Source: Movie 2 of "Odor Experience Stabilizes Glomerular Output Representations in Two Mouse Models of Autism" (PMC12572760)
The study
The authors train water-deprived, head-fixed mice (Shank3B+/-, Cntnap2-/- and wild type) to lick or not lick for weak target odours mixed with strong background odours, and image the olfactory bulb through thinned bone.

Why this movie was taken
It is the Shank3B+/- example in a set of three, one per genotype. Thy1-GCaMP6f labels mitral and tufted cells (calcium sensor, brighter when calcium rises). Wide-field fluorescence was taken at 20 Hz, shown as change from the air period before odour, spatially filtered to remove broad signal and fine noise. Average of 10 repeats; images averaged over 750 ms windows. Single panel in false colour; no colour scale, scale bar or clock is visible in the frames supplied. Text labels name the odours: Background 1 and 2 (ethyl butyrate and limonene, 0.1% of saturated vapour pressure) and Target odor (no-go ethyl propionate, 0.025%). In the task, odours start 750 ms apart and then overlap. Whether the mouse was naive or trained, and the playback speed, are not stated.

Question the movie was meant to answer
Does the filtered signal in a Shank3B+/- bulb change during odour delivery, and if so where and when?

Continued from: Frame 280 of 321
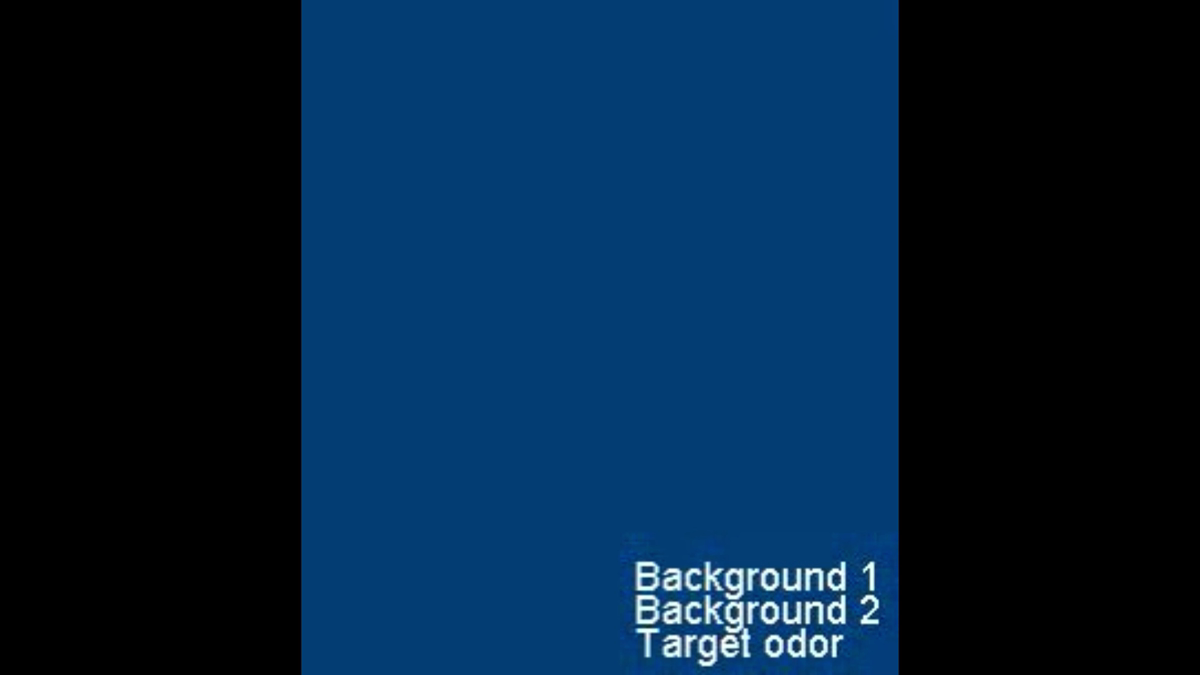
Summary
In this Shank3B+/- mouse, mitral and tufted cells carry odour signals from receptor neurons out of the bulb. From other work, receptor-neuron axons excite these cells in receptor-specific glomeruli, while local interneurons inhibit them. The odour labels start 15 images apart, matching 750 ms at 20 Hz, so each image is probably one 50 ms sample and 32 frames make 0.75 s.

Before odour (frames 1 to 84), GCaMP6f showed weak, shifting foci and a midline that swung between bright and dark about every 0.7 s. Background 1 is labelled from frame 85, Background 2 from 117 and the target from 149. A rise at frame 91 resembled the earlier swings and faded. The firm response appeared around frames 110 to 115, about 0.6 to 0.7 s after the first label, and was strong in both bulbs by 123. It partly lapsed, then rose sharply from about frame 160. Mirror-placed foci were intense at 172, lower at 215, and dropped again at 237 together with the midline band. They remained until the recorded images ended at frame 279; the rest is blank, so odour offset is not shown.

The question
Yes: the filtered signal changes during odour delivery, and this movie answers the question for this animal. The clearest change is in discrete, probably glomerular foci away from the midline, roughly paired across the bulbs. They are absent at frames 1 and 16, strong at 123 and 172, and weaker but present at 215 and 272. Most of the first response probably belongs to Background 1, because Background 2 had been labelled for only 0.15 s at frame 123. The later burst cannot be assigned to the target: it came 0.25 s after that label, added no lasting new focus, and has no clear counterpart at that time in the wild-type or Cntnap2-/- examples. Those two also show paired foci, with onset 0.4 to 0.6 s after the first label. One animal per genotype cannot show a genotype effect.

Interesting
1. Glomeruli differed in time course: members of the paired groups strengthened through the lull, while the most distant focus flared, fell by about two thirds and flared again. This could mean different receptor adaptation, inhibition or sniff coupling. Moderately sure. Test with single odours of matched duration, imaging receptor-axon calcium alongside output cells.

2. A rhythm of about 0.7 s ran through the midline and its bordering rows before odour, and the later flares of some foci were similarly spaced. Breathing is possible, since sniffing modulates these cells even in clean air (PMC3610170), but movement or blood could do the same. A slow fluctuation also occurs in the Cntnap2-/- example. Sure it recurs; unsure why. Test by recording breathing, heartbeat and licking with a calcium-independent reference image.

3. From about frame 162 to 235 the midline band was mostly dark, the field edges grew textured and a spot at one end of the midline flashed for about 0.1 s at a time; most of this stopped between two samples. Movement such as licking is likeliest, since licking moves the brain (PMC12119086). Moderately sure it is not neural. Test with video of the face and a reference image.

